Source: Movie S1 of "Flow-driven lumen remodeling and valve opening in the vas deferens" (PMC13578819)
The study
The authors image the vas deferens, the duct that carries sperm away from the epididymis, in living anaesthetised mice and in isolated tissue. They apply phenylephrine (PE), an adrenergic agonist, and study the duct wall, its luminal contents and kinase signalling.

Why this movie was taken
It is part of the basic description of the response to PE in vivo. An adult wild-type male under isoflurane has the vas deferens exposed through a scrotal incision, and 10 µL of 10 mM PE is applied onto the exposed tissue surface. Single-panel colour bright-field stereomicroscope view, with no fluorescent marker. The matching figure labels cauda epididymis, testis and vas deferens; the movie frames carry no structure labels. The proximal end of the duct is the one joined to the epididymis. The printed clock runs from -12 s to 60 s over 220 frames; zero is presumably PE application. No scale bar is printed in the frames shown.

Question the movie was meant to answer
Do the shape of the duct and its visible luminal contents change after PE, and if so when, where and in which direction?

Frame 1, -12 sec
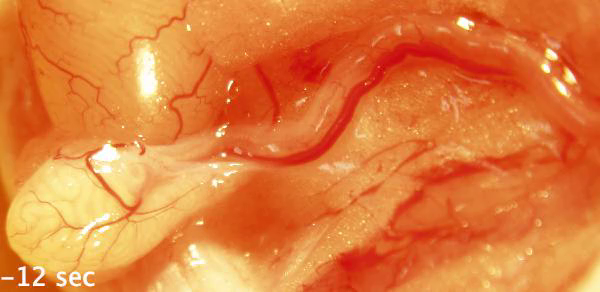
The vas deferens is at rest, with its blood supply intact and no drug yet applied. It leaves the cauda epididymis, the pale lobe whose packed, coiled tubule shows through its capsule and where sperm are stored; the larger body beside it, crossed by winding vessels, is the testis. The duct runs distally as a smooth, gently bent, translucent cord with a blood-filled vessel, probably a vein, along its flank and what looks like fat beneath.

From other work, the duct is a narrow epithelium-lined lumen inside a thick coat in which circular muscle lies between longitudinal layers [PMC3749770]. At emission, sympathetic nerves release noradrenaline and ATP. Noradrenaline acts on α1-adrenoceptors, which raise calcium through Gq and sensitise myosin to it, so the muscle shortens and drives sperm onward. PE needs no nerve firing. In isolated mouse vas deferens, however, much of its effect came from noradrenaline it displaced from nerve endings, with a smaller direct part; both routes ended at α1-adrenoceptors [PMC9546997]. Because PE bathes the exposed surface, it may also constrict nearby vessels.

The duct shows no constricted ring, kink or distinct bolus here, and the neighbouring vessel is wide and red. Sperm may already lie in the lumen, since bright-field light through this thick wall would hide a thin column. One frame cannot exclude slow spontaneous contractions.

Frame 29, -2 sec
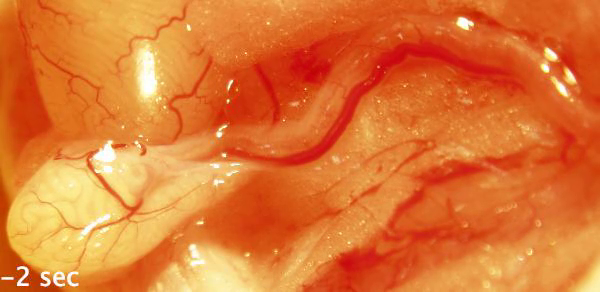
The duct stays quiescent through these ten seconds before the drug. The vas keeps the same bends and width from the cauda to its distal end, no ring of constriction travels along it, and no sperm mass appears in the lumen. This makes the spontaneous contractions left open earlier less likely, although a slow rhythm with intervals longer than ten seconds could still be missed. In other work, this muscle has little tone of its own and contracts mainly when its nerves fire, and isoflurane probably lowers that drive further.

The vein-like vessel beside the duct stays wide and full, and the vessels on the testis and cauda keep their calibre, so there is no sign of an adrenergic effect on the blood supply yet. The duct's surface glints fade, most likely because something shades the light, so this should not be read as a change in the wall.

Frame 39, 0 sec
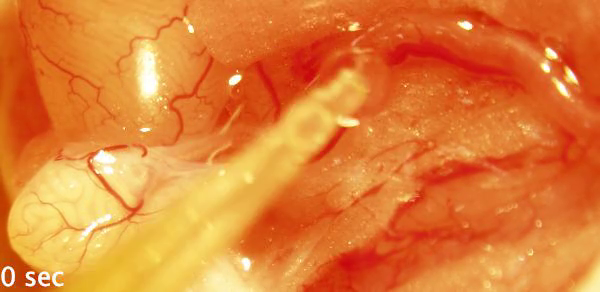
The vas deferens is now receiving its adrenergic stimulus but has not visibly answered it. A pipette tip with a hanging drop reaches the proximal duct beside the cauda, and the liquid spreads as a film that replaces the surface glints there. The tip then sweeps distally along the duct to its first large bend, all in under a second, confirming zero as PE application.

The uncovered distal duct keeps its width and curve, the vein beside it stays wide, and the testicular vessels hold their calibre. The pipette hides much of the proximal duct, so an early twitch there could be missed. A short lag is expected: PE must diffuse through the outer connective tissue before muscle α1-receptors can raise calcium. At 10 mM, even a strongly diluted dose should probably saturate them.

Because the proximal duct was wetted first, a slight proximal lead in later contraction could partly reflect delivery. Any touch by the tip could also stimulate the muscle mechanically.

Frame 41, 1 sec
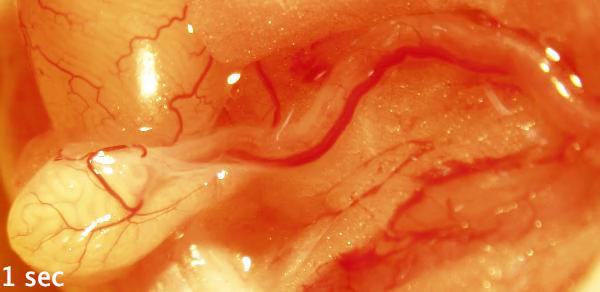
The vas deferens is still in the lag between receiving the drug and contracting. With the pipette withdrawn, the whole proximal duct is visible again. It runs as a smooth, wide cord from the cauda through its first large bend, with no constricted ring, shortening or pale sperm mass. A brief twitch behind the pipette remains possible, but no sustained contraction marks where the tip passed, so touch probably did not trigger one.

The duct surface has now lost its glints past the first bend, while those farther distally persist. PE has therefore probably spread along the proximal and middle duct but may not yet have wetted the far end, which strengthens the caution about reading a proximal lead.

The flanking vein stays wide and blood-filled even beneath the film, so its muscle has not visibly constricted either. Underneath, PE is probably still diffusing through the outer connective tissue, with Gq signalling and calcium release perhaps beginning in the outermost muscle cells.

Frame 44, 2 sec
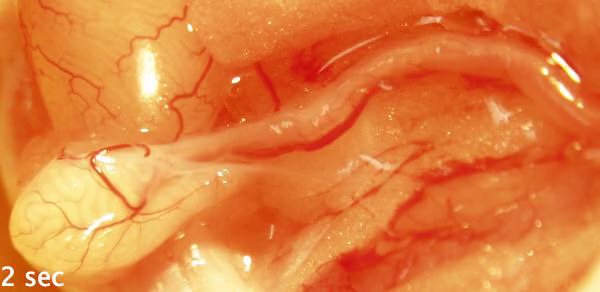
The vas deferens has begun to contract, ending the lag one to two seconds after PE. Its outer longitudinal muscle is probably shortening. The duct pulls its first proximal bend nearly straight and draws the more distal curve into a taut, smooth arc, while the cauda shifts very slightly toward it, as if tugged. The change starts small and then builds within a fraction of a second. The proximal and middle duct move nearly together, with no travelling ring, so drug spread and muscle-to-muscle coupling could both contribute.

The duct also looks paler and more sharply outlined, most clearly along the arc. Tightening muscle may be squeezing blood from the wall, though sperm entering the lumen could look similar; no distinct bolus has formed.

The flanking vein narrows and disappears in places along the arc. The moving duct probably covers or compresses it, but adrenergic constriction could add to this. Vessels on the testis keep their calibre, arguing against a general vascular response.

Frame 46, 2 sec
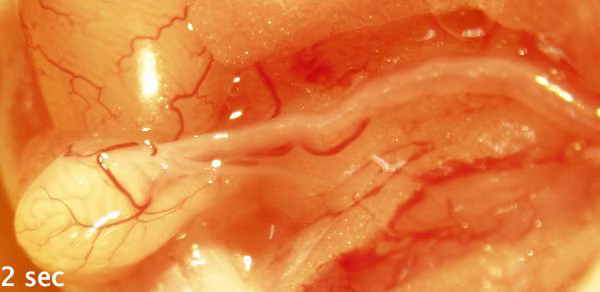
The duct's contraction is still building, and it now deforms the tissue around it. The arc flattens and pulls away from the outer edge of its bed toward the fat on its inner side, a smooth move with no travelling ring. The cauda is now drawn toward the duct about twice as fast as in the previous interval, so the pull has clearly reached the epididymal end. These movements fit axial shortening by longitudinal muscle.

The flanking vein supports this: its smooth course is thrown into a sharper fold beside the middle duct, as if the vein has become slack while the duct shortens. That favours mechanical displacement over constriction as the main cause of its changed appearance, although its thinner stretches could still reflect PE.

The proximal duct also looks slimmer. Shortening alone should thicken it, so circular muscle is probably contracting too, though tension from the middle duct or slight rotation could contribute. The duct is paler overall, but no discrete sperm mass is visible, so tissue movement does not yet demonstrate transport of contents.

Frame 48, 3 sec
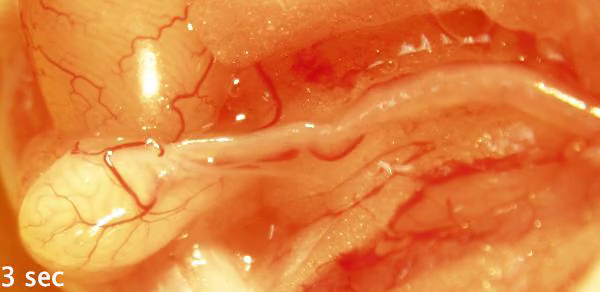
The duct is still shortening. The arc keeps drawing inward off its bed, and the cauda keeps moving toward the duct at about the same rate as just before, apart from a small shared jolt of the tissues, probably a breath. The duct's distal attachments probably resist the pull, so continued longitudinal shortening takes up slack in the bends while dragging the more mobile epididymal end.

As the arc withdraws, a red line opens along its outer edge, first at the proximal end of the arc and then further distally. This is probably the flanking vein or its bed being uncovered, which supports coverage over constriction as the reason the vein disappeared earlier. Its fold beside the middle duct also tightens. The testicular vessels are unchanged.

The proximal duct stays slim and the arc broad, with a slight step between them near the venous fold. This hints at uneven circular contraction, though rotation could mimic it. No pale bolus is visible, so movement of luminal contents remains unproven.

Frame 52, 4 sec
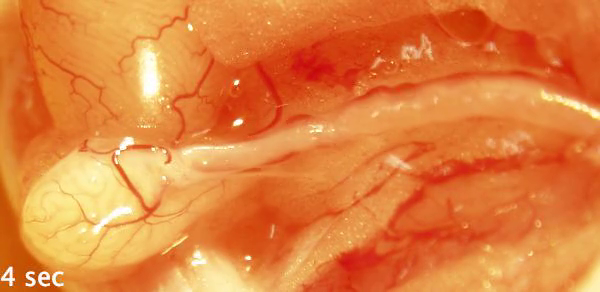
The vas deferens is still shortening. Its arc keeps withdrawing inward at a fairly even pace, and the cauda is drawn a little further toward it. The muscle is therefore sustaining and adding force about four seconds after PE, rather than twitching and relaxing, as expected while α1-receptor signalling keeps calcium high.

The middle duct also slides across the flanking vein. The venous fold shrinks from view beneath one edge while a short red loop emerges at the opposite edge. Along the arc, the uncovered vein is red and scalloped, as if slack beside a shortening duct. This strengthens the case for coverage over constriction, though some narrowing remains possible. The fold's earlier tightening was probably partly the start of this covering.

The step in width is now a smoother taper from slim proximal duct to broad arc, so rotation or overlap may have exaggerated it. The wall looks evenly pale, with no bolus and no sign yet of which way contents move.

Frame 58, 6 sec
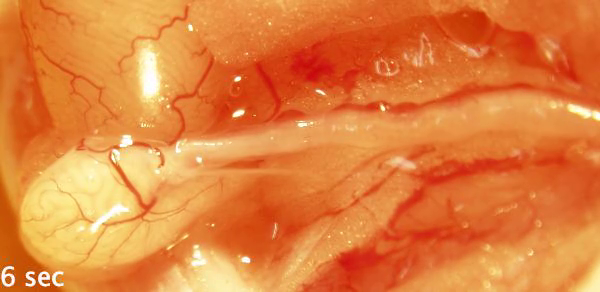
The contracting vas deferens is now straightening into a nearly direct line from the cauda. The proximal duct lifts toward the testis and partly covers a crossing vessel, while the distal arc sinks inward, meeting vessels in its inner bed. Tension from longitudinal muscle explains these opposite shifts: a shortening cord pulls out its remaining bends. The arc's inward motion appears to slow late in the interval, probably because little slack remains or its attachments resist.

The cauda stops approaching and edges slightly back, perhaps turning. This need not mean relaxation, because the duct keeps straightening; realigned tension or a stiffened duct pushing back could do it.

The flanking vein lies exposed as dark, blood-filled scallops along the middle duct. This fits slack folding and argues against its complete closure, although segmental constriction could also contribute. Testicular vessels look unchanged. No pale bolus or moving column appears, so shape change still precedes any visible transport.

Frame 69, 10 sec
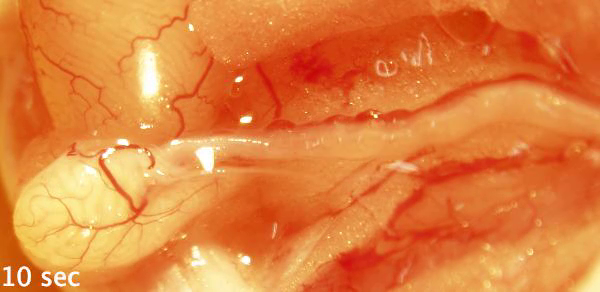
The vas deferens has passed its peak shortening and is now partly lengthening again. From about eight seconds the cauda moves steadily away from the duct, while the distal arc rises outward and regains its bend. The reversal is slower than the pull that preceded it, so the cauda's slight retreat in the last note was probably its beginning rather than just turning.

Longitudinal muscle is probably losing force, perhaps as the initial calcium rise fades while PE is still present, and the stretched attachments recoil. Alternatively, circular muscle could be squeezing the duct longer, but no clear narrowing supports this.

The middle duct stays fairly straight and the vein beside it stays scalloped, so release is incomplete. The proximal duct settles back, uncovering more of the rounded venous bulge beside it. The proximal and middle duct lose the paleness of the first contraction and look more translucent, perhaps as blood refills the wall. No pale bolus or moving column appears, so this first contraction gives no visible evidence of transport.

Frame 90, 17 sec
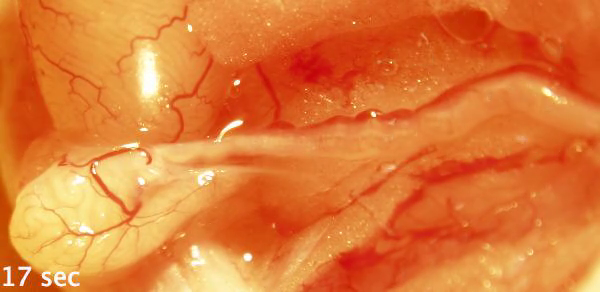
The vas deferens keeps lengthening until about 15 seconds, slowing as it goes, and then stalls. The cauda returns almost to its resting distance and edges back only slightly at the end, while the distal arc rises outward into a sharper bend. Longitudinal force has probably fallen to a new balance with the stretched attachments. The small return could be renewed tone or passive settling. The flanking vein stays scalloped and the middle duct straight, so the duct has not regained its resting shape.

The contents now appear to move. The proximal duct, translucent at 10 seconds, turns creamy beside the cauda from 11-12 seconds, and the boundary of this pale band shifts distally to about a quarter of the visible duct by 17 seconds. Its colour matches the sperm-filled cauda, and the duct beyond it is still translucent, so sperm entering the lumen and moving distally is the likeliest reading. PE may be squeezing them out of the cauda while the duct's own longitudinal pull eases. Wall blanching or rotation could still contribute, because the boundary is diffuse rather than a sharp bolus. The cauda's coiled tubule shows no obvious emptying, and its vessels keep their calibre.

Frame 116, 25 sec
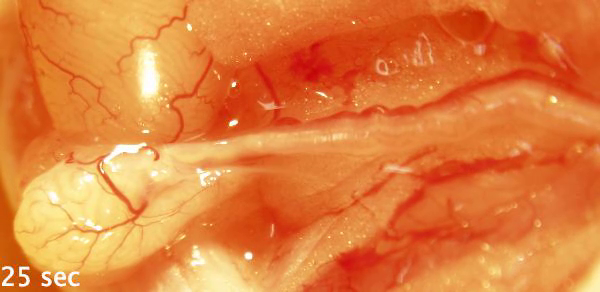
The vas deferens is taking up tension again, slowly. The cauda reverses its earlier retreat and creeps steadily toward the duct, while the distal bend settles slightly inward. This suggests the small return seen at 17 seconds was the start of renewed tone rather than passive settling. The muscle is probably entering a weaker, sustained phase, with continued α1 signalling, calcium entry and calcium sensitisation holding force after the fast first contraction. The flanking vein stays scalloped, so the duct is still short of its resting length.

Meanwhile the creamy band advances into the middle duct, its boundary passing from about a quarter to just over two fifths of the visible duct. It moves away from the cauda while the cauda itself creeps toward the duct, so tissue displacement alone does not explain it. This fits a column of sperm being driven distally. Fine cross-lines near its leading part are glare off a wrinkled wall as the film thins, and may make the front look further ahead than it is. The faint streak in the distal arc is not part of this advance, because that wall was already pale at the first contraction and has not brightened. The cauda's coils show no clear emptying.

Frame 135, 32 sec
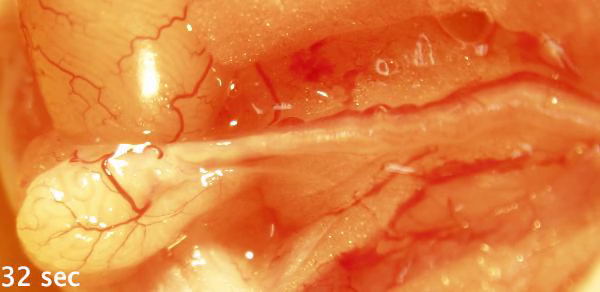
The vas deferens is still slowly building tone rather than starting a second fast contraction. The cauda keeps creeping toward the duct, its surface vessels and coils moving with it as a unit, while the distal bend settles slightly further inward. Longitudinal muscle is therefore probably still shortening against its attachments, at a small fraction of the speed of the first pull. That fits calcium entry and Rho-kinase-type calcium sensitisation; in other work, Rho-kinase inhibitors weaken PE contractions of mouse vas deferens [PMC3749770]. Passive recoil of the surrounding tissue could contribute.

The flanking vein stays blood-filled and scalloped, and the testicular vessels keep their calibre, so any vascular effect remains local or slight.

The creamy band brightens and widens in the middle duct, and its boundary edges further distally, more slowly than before, to a little under half of the visible duct. Sperm are therefore probably still entering and filling the lumen there, perhaps against rising resistance ahead. The distal arc does not pale with it, although it shares the contraction, which weakens general blanching as the explanation. The cauda's coils look just as full, so any net emptying is too small to see.

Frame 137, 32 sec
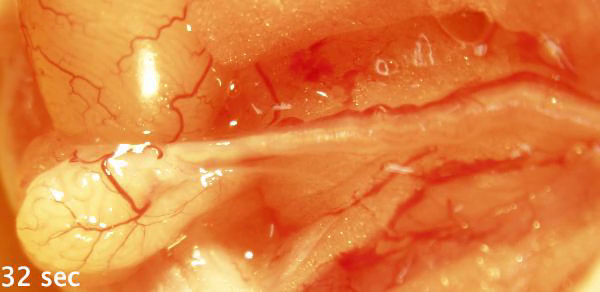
The vas deferens makes no visible new response in this fraction of a second. It holds its nearly straight course and distal bend, and the flanking vein stays scalloped and blood-filled. The muscle is probably still maintaining the weak, sustained tone described earlier, whose creep is too slow to register over so short a time.

The testis, cauda, duct and surrounding bed do shift briefly together and then return to the same positions. A shared, reversible jolt like this is most likely a breath under isoflurane, not a duct contraction, which would change the distance between cauda and duct. Very small cauda movements in earlier notes therefore need the same caution, although the large pull and the steady, seconds-long reversals do not fit a single breath.

The pale streaks keep their place and extent and the cauda's coils stay full, so this interval adds no evidence of luminal transport.

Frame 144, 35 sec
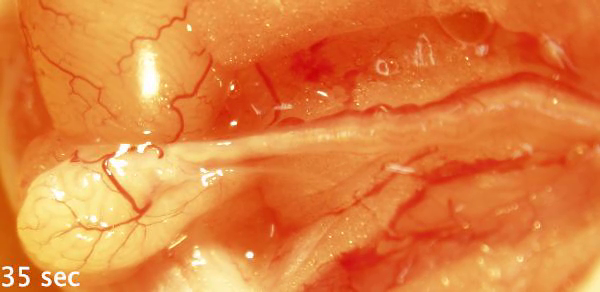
The vas deferens is holding its tone, with no second fast contraction and no relaxation. The cauda creeps toward the duct by a barely detectable amount, no larger than the breathing-related shifts noted earlier, so it is safest to say that shortening has nearly levelled off. The duct stays almost straight up to its distal bend, and the flanking vein remains scalloped and blood-filled. The muscle's force is probably now close to balancing the pull of the stretched attachments, held by continuing α1-receptor signalling and calcium sensitisation.

The creamy band keeps lengthening distally by a small step, so that its boundary lies close to half-way along the visible duct. No discrete bolus passes; the pale column seems to extend continuously from the cauda. This continues the proximal-to-distal order of filling while the duct's length hardly changes, so filling no longer depends on visible shortening or lengthening. Circular muscle or pressure from the cauda is a possible drive, but neither can be seen. The streak in the distal arc keeps its place, and the cauda's coils still look full.

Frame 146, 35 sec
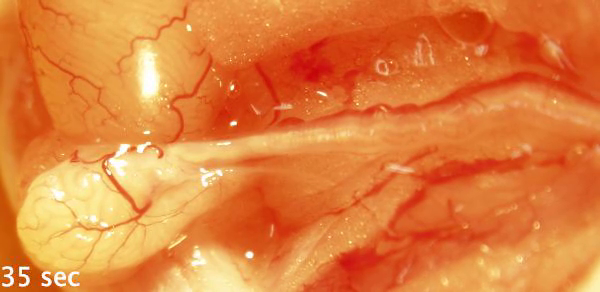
The vas deferens gives no new contractile response in this fraction of a second. The cauda, testis, duct and surrounding bed jolt together, then return to where they were, leaving the cauda's distance from the duct unchanged. Such shared jolts have recurred every two to five seconds since before PE, which makes slow breathing under isoflurane the likely source and a drug effect unlikely. The cauda's vessels look faint and thin for an instant, but this is motion blur rather than constriction, since they regain their full calibre at once.

The duct stays nearly straight up to its distal bend beside the scalloped, blood-filled vein. Its muscle has therefore probably kept the same tone, with α1-receptor signalling still balancing the pull of the attachments. The creamy band looks the same before and after and the cauda's coils look as full, so the jolt did not visibly shift luminal contents; the band's slow distal advance is too small to register over so short a time.

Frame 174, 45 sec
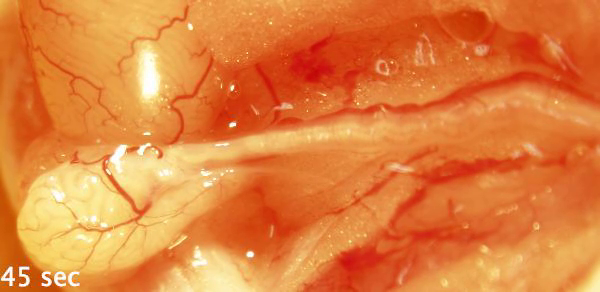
The vas deferens has settled into a steady hold. Over these ten seconds the cauda's distance from the duct and the distal bend stay the same to within breathing-sized shifts, so the levelling-off suspected at 35 seconds now looks like a real plateau. The muscle is neither relaxing nor starting a second fast pull. In isolated mouse vas deferens, PE gives a fast contraction followed by a maintained one [PMC9546997]. This duct is probably in the maintained phase, with calcium entry and sensitised myosin holding force against the stretched attachments, although stiff or slow-recoiling tissue could also help hold its shape.

The flanking vein is still scalloped and blood-filled 45 seconds after PE, further weakening the case for strong venous constriction.

The creamy band keeps changing although the duct's length does not. It widens and brightens through the middle duct, and its boundary advances to about half of the visible duct. Sperm are probably still being pushed distally during the hold, by a process that needs no further shortening, perhaps circular squeeze or pressure from the cauda. The distal arc beyond stays as it was. The cauda's coils look as full as before, so only a small part of its store need have moved.

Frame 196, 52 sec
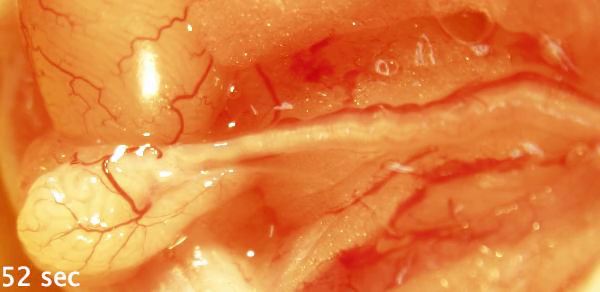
The vas deferens is still in its plateau, with no visible new contraction or relaxation 52 seconds after PE. The cauda, the straight middle duct and the distal bend keep their relative positions to within breathing-sized shifts, and the flanking vein stays scalloped and blood-filled. The muscle is probably still holding tone through α1-receptor signalling, with no sign yet that receptor desensitisation or drug washout is letting the duct lengthen. A constant length does not prove constant force, however, because slack or slow-recoiling attachments could hide a modest decline.

The duct also shows no repeated fast pulls. In this movie, the large shape change therefore remains a single early event followed by slow adjustment and a hold.

The creamy band advances again, past the half-way point of the visible duct and toward the start of the arc, and brightens most just behind its boundary. Luminal filling in the distal direction is therefore probably continuing during the hold. The band remains joined to the cauda and no separate bolus breaks away. The arc itself has not changed, and the cauda's coils look equally full.

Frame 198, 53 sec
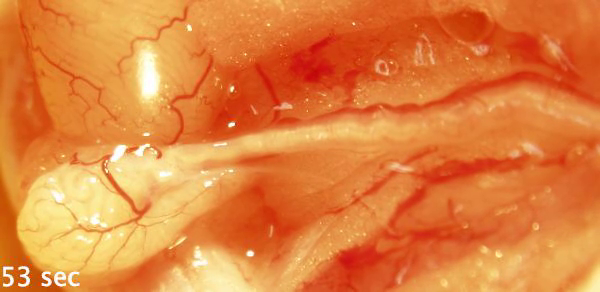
The vas deferens makes no new contractile response in this fraction of a second; the plateau continues. The cauda, the neighbouring testis and the surrounding bed shift together, with the cauda moving briefly away from the duct's distal end, and all return to their earlier places. The cauda's surface vessels blur slightly and then sharpen at the same calibre, so they have not constricted. This is another of the shared, reversible jolts that recur every two to five seconds through the movie, best explained by slow breathing under isoflurane.

The duct recovers the same nearly straight course and distal bend beside its scalloped, blood-filled vein. Its muscle is therefore probably holding the same sustained tone, and the jolt neither released it nor triggered a stretch-evoked twitch. The creamy band returns with the tissue and looks the same, so the jolt does not displace the column along the duct; this interval is too short to show its slow advance.

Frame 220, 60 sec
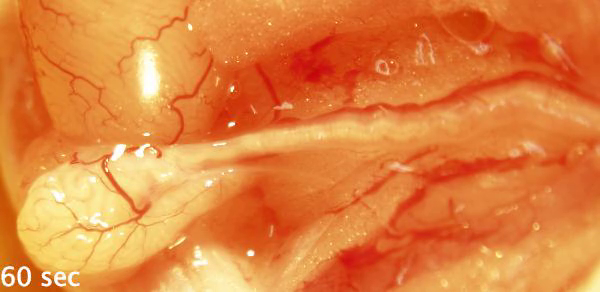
The vas deferens holds its plateau to the end of the movie, with no new contraction or relaxation in these last seven seconds. The duct stays nearly straight up to its distal bend, the cauda keeps its distance, and the flanking vein and inner-bed vessels remain blood-filled. One minute after PE, α1-receptor signalling is probably still sustaining muscle tone, though slow tissue recoil could help hold the shape.

The creamy band still creeps distally and now reaches beyond half of the visible duct, at the start of the arc. It began beside the cauda at 11-12 seconds and its boundary has moved only away from the cauda since then, fast at first and slowly during the hold. This supports filling in the proximal-to-distal direction, most likely by sperm. The distal arc has not paled with it, which argues against a wall effect shared by the whole duct, although blanching or rotation confined to this stretch cannot be excluded. The cauda shows no visible emptying.

Overall, the duct shortens within about two seconds and draws the cauda toward it, partly lengthens, mainly from about eight to fifteen seconds, then slowly regains tone and holds without returning to its resting shape.

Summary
The vas deferens is a narrow lumen inside a thick muscular coat. In other work, noradrenaline acting on α1-adrenoceptors contracts this muscle at emission; PE engages the same receptors without nerve firing, partly by displacing noradrenaline from nerve endings [PMC9546997]. From -12 s the duct lay quiescent, gently bent and translucent. PE arrived at 0 s, and within about two seconds the duct shortened, straightened and paled, drawing the cauda toward it. Longitudinal muscle probably dominated, with possible circular narrowing proximally. The cauda reached its furthest point at about 4 s and the arc sank until about 6 s. The duct then partly lengthened until about 15 s, bringing the cauda almost back to its resting distance, perhaps as the early calcium rise faded. Slow shortening resumed after 17 s, regained roughly half of the first pull and levelled off near 35 s, leaving the duct straighter than at rest, probably held by sustained tone. Meanwhile a creamy band appeared beside the cauda at 11–12 s and its boundary advanced distally to the end of the movie. Sperm filling the lumen is the likeliest explanation. Shared jolts every two to five seconds, present before PE, are probably breaths.

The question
Yes for shape, and probably for contents. Shape change is clear: compare -12 s with 2 s for fast straightening along the proximal and middle duct, and with 17, 35 and 60 s for incomplete recovery. The cauda moved toward the duct, back, then slowly toward it again. The creamy band changes later and in one direction. Its boundary lies at about one-sixth of the visible duct at 12–13 s, a quarter at 17 s, just over two fifths at 25 s, about half by 35–45 s, and 55–60% at 60 s. It advances fastest up to 25 s, though glare may exaggerate that early rate. The proximal-to-distal direction is visible. That the band is sperm is probable: it matches the cauda's colour and starts there, and the distal arc does not pale progressively although it contracts. Local blanching or rotation could contribute, and no cauda emptying is visible. In the study's isolated wild-type duct, milky fluid leaves the cut distal end by about 17–21 s after PE, and in its view of luminal sperm flow a small packet moves distally within about 4 s, both in the same direction.

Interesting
1. The middle duct ends up on the opposite side of its flanking vein (-12 versus 6 s) and stays there. Shortening may roll the duct or slide it over the vein. The change of side is clear; rotation is a guess. Surface dye marks along the duct would separate the two.

2. The creamy band appears during partial lengthening, not during the fast pull, then keeps advancing through the renewed shortening and the hold. Its progress therefore does not follow overall duct length. Relaxation might open the way at first, while contraction of the cauda or circular muscle keeps pushing. I am confident of the timing, unsure of the cause. Labelled sperm imaged together with duct diameter and length would test this, with an α1-blocker and a vehicle drop as controls.

3. The band has fine cross-lines at 35 s and an uneven edge at 60 s. The shortened wall may buckle into folds, or circular muscle may contract in segments. Confidence is low because glare contributes. Optical sectioning of the living wall, or rapid fixation and longitudinal sections, could distinguish these.

